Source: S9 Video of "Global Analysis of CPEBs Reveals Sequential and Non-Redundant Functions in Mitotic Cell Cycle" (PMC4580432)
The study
CPEBs are RNA-binding proteins that recognise a short element (CPE) in the 3'UTR of some mRNAs and regulate their poly(A) tails and translation. The authors deplete each of the four CPEBs in turn in HEK-293 cells, using IPTG-inducible shRNAs, and examine cell division and reporter translation.

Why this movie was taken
It is the CPEB3-knockdown condition (CPEB3 shRNA+) in a set that also has control cells, the other knockdowns and a CPE-mutant reporter. Cells carry a destabilised GFP (half-life about 2 h) with a CPE-containing cyclin B1-based 3'UTR, and a destabilised RFP (half-life about 8-12 h) with a control 3'UTR. Filming began two days after induction, on a spinning disk confocal. Two greyscale panels lie side by side, presumably the GFP and RFP channels of one field; they are unlabelled, so which is which is unsure. The methods give one image every 10 min; no clock or scale bar is visible in the frames seen.

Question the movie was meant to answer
In cells depleted of CPEB3, does the brightness of each reporter change over time in individual cells, and does any change relate to cell division?

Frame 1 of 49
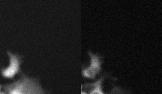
These HEK-293 cells make two short-lived fluorescent proteins that differ in how their mRNAs are controlled. The GFP mRNA carries a CPE-containing, cyclin B1-based 3'UTR, which CPEB proteins can bind; the RFP mRNA carries a control 3'UTR. In other systems, CPEBs hold such mRNAs quiet with short poly(A) tails or, when switched by signalling, promote tail lengthening and translation, often around M phase. GFP, with a half-life of about 2 h, should follow changes in synthesis fairly closely, whereas RFP lasts 8-12 h and responds sluggishly. CPEB3 has been targeted for two days, so the test is whether CPE-driven output still changes as a cell divides, or whether the other CPEBs suffice.

At the start, one curved cell, tapering to a thin process, contains both reporters. Its elongated, attached shape suggests interphase, since mitotic HEK cells normally round up. Its thicker end is brightest, probably because more cytoplasm lies in the light path there. Neighbours below it express the reporters in different proportions: a broad, diffuse signal in one channel is much weaker in the other, suggesting cell-to-cell differences in expression, although focus may contribute. The channels are unlabelled, so this single frame cannot say which reporter is stronger or how translation is changing.

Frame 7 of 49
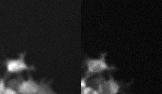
The bright cell spends this roughly one-hour interval reshaping its cytoskeleton, without dividing. It first extends a long, knob-tipped process, pulls it back within about half an hour, becomes briefly compact, then puts out two shorter processes on its other side. Actin-driven extension and myosin-driven retraction probably power this probing of the substrate. The compact stage could look like mitotic entry, but the cell neither cleaves nor stays round, and renewed protrusions favour interphase.

In the right-hand channel, a dimmer centre with a brighter rim appears in several frames, probably a nucleus that partly excludes that reporter; its persistence at the compact stage also argues against mitosis.

The body brightens in both channels, by about a tenth in the left and a fifth in the right. A shared rise fits a thicker, compact cell, and a neighbour's process crossing beneath may add to the right-hand signal. Neighbours below also shift and reshape, so this is no evidence yet for a division-linked translational change.

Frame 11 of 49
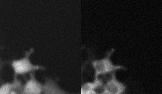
The bright cell remains in interphase, spreading and strengthening its attachments instead of rounding to divide. Over about 40 minutes its two outer processes bend and shift but persist, with the side process becoming longer, probably as actin pushes the tips out and adhesions hold them. Toward the neighbours below, an oblique strand sharpens, then gives way to two clear strands. These are roughly twice as strong in the right-hand reporter as in the left, unlike the bright cell, so they are probably processes of the neighbours, which are rich in that reporter.

The cell's left-channel signal becomes dimmer and more even, undoing much of the earlier rise. A 2 h GFP could fall by about a fifth in this time if synthesis stopped, but the right-hand reporter dims by at least as much, about 17% against 11%. Decay would take only 4-6% of an 8-12 h RFP, so thickness or overlap with other processes is the likelier cause.

The right-hand reporter leaves dim, rimmed centres here and in neighbours, whereas the left-hand one fills the bodies more evenly. If the RFP forms an oligomer too large to enter nuclei freely, the right panel is probably RFP and the left GFP, but this is a guess.

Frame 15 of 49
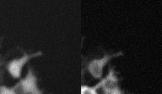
The bright cell changes from multipolar to a teardrop, with one dominant process, and stays in interphase. Its upper process thickens and forks at the tip, then resolves into a single long extension, while the body draws in at the opposite end. Actin-driven extension on one side and myosin contraction on the other probably produce this polarity. The dim, rimmed nucleus in the right-hand channel now fills the rounded end, another sign that the cell is not in mitosis.

The neighbour below becomes taller and pointed as a gap opens between the two cells. Midway, the side process appears joined to this neighbour before disappearing, so my assignment of it to the bright cell was probably wrong, at least in part.

The bright cell's left-channel signal rises as the body compacts, then falls as it lengthens, again following shape rather than a steady change in synthesis. A neighbour at the lower edge brightens mainly in the right-hand channel, but its movement or focus may explain that.

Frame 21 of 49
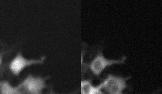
The bright cell stays in interphase and redirects its leading process. The old process thickens and draws in, leaving a blunt, elongated body, then two thin branches emerge. Within about 10 minutes only one remains, probably the lower, and it lengthens into a thin process with a small fork at its tip. Actin probably drives both branches, with adhesion deciding which survives.

The neighbour below loses its pointed top and becomes broader, putting out a thin side process as the gap between the cells widens.

The bright cell's left-channel signal rises, dips and rises again, about equally bright at its two compact stages; the right-hand reporter follows with a slightly smaller rise. Summed over the whole cell, both vary by about a tenth with no lasting trend, so thickness explains most of this and GFP accumulation need not be invoked. The right-hand reporter now outlines a clear, dim nucleus, so the cell is not in mitosis. The left-hand reporter is bright over that same region, which fits small GFP entering the nucleus and modestly supports my channel guess.

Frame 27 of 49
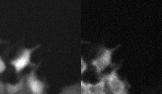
The bright cell turns its front toward the open space above, still without rounding or dividing. Its side process withdraws over about 20 minutes, briefly meeting or overlapping an extension from the neighbour below. A broad front then narrows into a new, kinked process, and the body finally shortens behind it. Actin growth at the new front and myosin contraction elsewhere probably drive the turn. The neighbour's thin extension persists separately for a while before shortening.

The bright cell's left-channel signal climbs to its highest level yet, with the brightest part starting to saturate, but the right-hand reporter rises in step: summed over the cell, each gains about a fifth in an hour and their ratio hardly changes. An 8-12 h RFP should not normally accumulate that fast, so more of the cell in the light path or in focus is the likelier shared cause. No CPE-specific accumulation is seen. The left-hand rise looks stronger because that reporter fills the nucleus, where the narrowed body is thickest. The neighbour also brightens in the left channel as it narrows.

The dim nucleus becomes indistinct in the right-hand channel. Nuclear envelope breakdown could do this, but the elongated shape favours a change of focus or cell tilt.

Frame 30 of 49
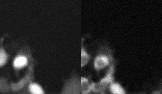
Two cells now draw their bodies together, and either could be nearing mitosis, though neither has divided. The bright cell shortens into a smooth oval over about 30 minutes, as a faint process above it extends and then fades. Its dim nucleus is clear again in the right-hand channel, so its earlier disappearance was probably focus or tilt, not envelope breakdown. By the end that dim centre is smaller, but still present, arguing against full mitosis.

The neighbour below is the stronger candidate. It becomes a compact oval with a visible nucleus, then within one frame brightens in both channels and loses the dim centre. Cortical rounding plus envelope breakdown would fit, but focus could mimic it. A dimmer cell beside it now sends an extension up past the bright cell, so some earlier processes assigned to this neighbour may have belonged to that cell.

Rounding probably explains most of the brightening in both cells. The bright cell's footprint shrinks by almost a fifth and its right-hand signal per area rises by about a quarter, while the right-hand total hardly changes: the same reporter is packed into a smaller, thicker body. Over a third of its area is now saturated in the left channel, so a gain in probable GFP can no longer be measured, but none is needed to explain the rise.

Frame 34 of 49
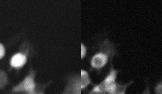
The neighbour below the bright cell has probably divided. It stays compact for about 10 minutes, then appears as two adjoining rounded lobes, as expected if an actomyosin ring had pinched it. The lobes then flatten and put out processes, like daughters re-attaching. This strengthens the mitotic reading, although the lower daughter lies partly out of view and the dimmer cell overlaps the upper one.

The probable daughters lose much of the left-channel signal within 20 minutes; the right-hand signal falls less. Decay with a 2 h half-life would remove only about 11% in that time even with no synthesis, so flattening or focus must contribute. Reduced GFP synthesis after division cannot be read from this.

A cell at the left edge has probably entered mitosis as well. It rounds up, and its rimmed nucleus in the right-hand channel is replaced within 10 minutes by an evenly bright body, as envelope breakdown would produce, although the cell is partly out of view. Its left-channel signal, which is not saturated, hardly changes.

The bright cell stays compact and enlarges slightly, with a clear, broad nucleus in the right-hand channel, so it has not entered full mitosis. Its left-channel signal stays near saturation.

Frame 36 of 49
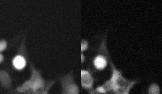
The bright cell has probably entered mitosis. Over about 20 minutes it rounds from an oval into a small sphere, as cortical actomyosin tension would produce. Its dim nucleus disappears from the right-hand channel within the first 10 minutes and stays absent as the cell becomes a sphere. Together these changes suggest nuclear envelope breakdown, letting the previously excluded reporter, probably RFP, flood the nuclear space; focus is now a weaker explanation than it was earlier.

The right-hand signal rises sharply, too fast for new synthesis of a protein lasting 8-12 h to be the likely main cause; mixing and greater thickness fit better. The left-hand signal was already near saturation before rounding, so any M-phase gain in probable GFP is hidden.

At the left edge, a rounded bright cell becomes two bodies within one frame, probably cytokinesis, though it is partly out of view. The cells below spread further, and a dim nucleus clears in one, consistent with interphase. A thin process again reaches up past the bright cell.

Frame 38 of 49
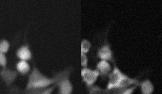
The bright cell divides. Its sphere first elongates, as expected when anaphase spindle forces push the poles apart, and within the next 10 minutes becomes two similar, rounded daughters separated by a deep cleft across that long axis. An actomyosin ring probably made the cleft, though complete abscission cannot be judged. This confirms the mitotic reading: about 30 minutes pass from loss of the nuclear outline to cleavage, give or take one 10 min frame, so this cell can divide, if CPEB3 was indeed depleted in it.

Both reporters become dimmer per unit area in the daughters, but this is not loss of protein. The right-hand signal falls by over a quarter while the daughters cover about a third more area, and its total stays within about 5% of the mother's, so the same reporter is spread through two thinner bodies. The left-hand signal drops out of saturation, so its true fall is unknown. It is now lower relative to the right-hand one than it was in interphase, as expected while the nuclear pool of probable GFP is mixed through the cell. Nothing here requires CPE-specific control.

In the pair at the left edge, dim centres now appear in the right-hand channel, suggesting reformed nuclei and supporting their earlier division. The new daughters show no equally clear nuclei yet.

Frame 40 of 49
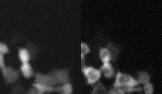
The two daughters leave mitosis by rebuilding their nuclei and starting to re-attach. Within 10 minutes they lose their round outlines and become angular, and the lower one points toward the cell beside it, as expected when cortical tension relaxes and adhesions return. The deep cleft gives way to a broader neck. The daughters are probably pressing together or still share a bridge; furrow regression is possible, but the waist persists.

About 20 minutes after cleavage, each daughter has a dim centre in the right-hand channel, while the reporter is brightest on either side of the junction. This suggests reformed envelopes excluding probable RFP, with cytoplasm gathered between nuclei set toward the outer ends. The left-hand reporter fills those regions more fully, again fitting nuclear-permeable GFP.

The left-hand signal shows no sustained post-division fall, so no shutdown of CPE-driven synthesis is evident, though 20 minutes would reveal little. At the left edge, the lower cell of the earlier pair stretches into a strand, probably spreading.

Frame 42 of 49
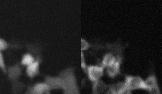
The two daughters settle into early interphase as separate cells, moving relative to each other while remaining in contact. Over 20 minutes they first shorten and a sharper boundary separates them. They then slide until the lower daughter lies partly beside the upper, and both become angular, probably as new actin protrusions and adhesions pull on them unequally. Their distinct bodies and changing angle make furrow regression, raised earlier, less likely, though a thin bridge could remain.

In the right-hand channel, the bright patch at the junction breaks up into rims around dim centres, as expected if cytoplasm redistributes around re-formed, expanding nuclei.

The left-hand signal falls modestly, the upper daughter's later than the lower's. Loss of 2 h GFP without synthesis could contribute about 11%, but flattening or focus would also dim it, and the right-hand signal weakens at the junction too. No CPE-specific drop is established.

Below, neighbours spread and shift around a widening gap.

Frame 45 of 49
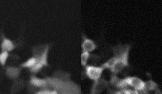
The two daughters spread in opposite directions, moving further into interphase about 70 minutes after cleavage. Within 10 minutes the lower one becomes a long body with a process reaching upward, beside a faint sheet that may be its lamella or part of another cell. The upper daughter first stays compact, then draws into a point that nearly meets the neighbour rich in the right-hand reporter. Rac-driven actin and new adhesions probably power this spreading. Each daughter has a distinct dim nucleus in the right-hand channel, and a seam separates them, further weakening furrow regression.

The left-hand signal falls sooner and further in the spreading daughter, while its compact sister briefly brightens. Sisters that inherited similar cytoplasm should decay alike, so thickness or focus probably drives this difference. Decay of a 2 h GFP without synthesis could remove about 16% over 30 minutes; no CPE-specific change is clear.

At the left edge, the lower cell of the earlier pair shortens from a strand, so its stretching was temporary.

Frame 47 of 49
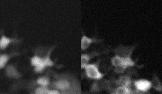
A third cell has probably entered mitosis. The neighbour at the lower right is still elongated with a dim nucleus, then draws in around it, and within the next 10 minutes becomes a smooth oval whose right-hand signal rises sharply and fills the nuclear region. Rounding plus nuclear envelope breakdown explains this best, as in the bright cell, though focus could contribute. Its left-hand signal is far from saturation and rises only modestly, so no large M-phase burst of probable GFP is evident yet, although overlapping haze and the short time limit that reading.

The two daughters remain in interphase. The pointed one withdraws its tip and rounds around a clear nucleus, while its sister's upward process tilts outward and a side point forms. The faint sheet stays with that process, so it is more probably a lamella. As the spreading sister shortens, its left-hand signal partly recovers, supporting thickness as the cause of the earlier difference.

The pair at the left edge separates and extends thin processes.

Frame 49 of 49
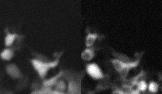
The third cell divides: its oval becomes rounder over 10 minutes, then splits into two compact daughters, both still bright in the right-hand reporter. This confirms its mitotic entry, with about 20 minutes from loss of the nuclear outline to cleavage, give or take one 10 min frame, similar to or slightly shorter than in the bright cell. Its left-hand signal stays near the surrounding haze, with no obvious burst before division.

The neighbour rich in the right-hand reporter, near the left edge, probably enters mitosis too. Its dim nucleus is clear until the last 10 minutes, then the cell becomes a smooth oval as that reporter brightens and fills the centre, consistent with envelope breakdown. Its probable GFP barely changes.

The earlier daughters keep spreading in interphase. The faint sheet no longer follows the outward-tilting process, so my lamella assignment is less secure.

Cells in this knockdown condition can therefore divide. No clear division-linked GFP pulse emerges, but saturation, thickness and haze could hide a modest one, and comparison with the control movies is needed to attribute this to CPEB3.

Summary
These HEK-293 cells keep remodelling and dividing two days after CPEB3 shRNA induction. At 10 min per frame, the movie spans about 8 h. For over 5 h the main cell stays in interphase, extending and retracting processes around an intact nucleus. Both reporters brighten together from about 3 h 20 min as the cell becomes compact, and much of the left channel is saturated by about 4 h 50 min. Its nuclear outline is gone by about 5 h 40 min, probably through envelope breakdown. It cleaves by about 6 h 10 min, and its daughters rebuild nuclei within about 20 min and spread again. A neighbour and a left-edge cell probably divide at about 5 h 10 min and 5 h 50 min. Another cell divides at 8 h, as a fifth probably enters mitosis. CPEBs can tune synthesis from the CPE-bearing mRNA, but measured brightness also depends on decay, cell thickness, focus and nuclear access.

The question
Partly. Both reporters change in individual cells, but in the main cell they change together: from frame 21 to 27 each gains about a fifth, and the left/right ratio stays near 1.5, without a rising trend, through frame 29. After that saturation hides the left peak. At envelope breakdown the right channel jumps in all five cells seen entering mitosis, while the left shows at most a modest gain wherever it is unsaturated. So no CPE-specific pulse is seen before or during division. In the control movie, the left/right ratio of the whole cell group climbs by about a quarter over the first 4 h, and one dividing cell brightens more in the left than the right before it rounds. In the CPE-mutant movie a rounding cell gains only in the right channel. These fit left being GFP and a blunted CPE response without CPEB3, but they rest on very few cells and differently scaled displays. Measured knockdown and ratios from many cells are still needed.

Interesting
1. The knockdown cell reaches mitosis with a flat reporter ratio (frames 1–29), unlike the control group. CPEB3 might support CPE-driven translation in late interphase, or this may be cell-to-cell variation. Other CPEBs could still act in M phase: ERK2 and Cdk1 activate CPEB4 then (PMC5089860). Confidence is low. Unsaturated z-stacks, a FUCCI cell-cycle marker and CPEB3 rescue would test it.

2. The right-hand reporter appears excluded from nuclei and fills the cell about 20–30 min before cleavage (frames 30–32, 33–36, 35–38 and 47–49). It could time envelope breakdown without another label. The left/right ratio drops sharply at this moment in the control too, so redistribution can mimic a change in expression. Confidence is high about exclusion, moderate about breakdown. A lamin or histone marker and whole-cell integrated intensity would test it.

3. Cells enter mitosis with very different reporter ratios: the main cell is rich in the left reporter, two later cells in the right (frames 34 and 49). This could reflect reporter copy number or different CPE regulation. Confidence is high in the difference, low in its cause. Single-copy bidirectional reporters and single-molecule RNA FISH would distinguish these.

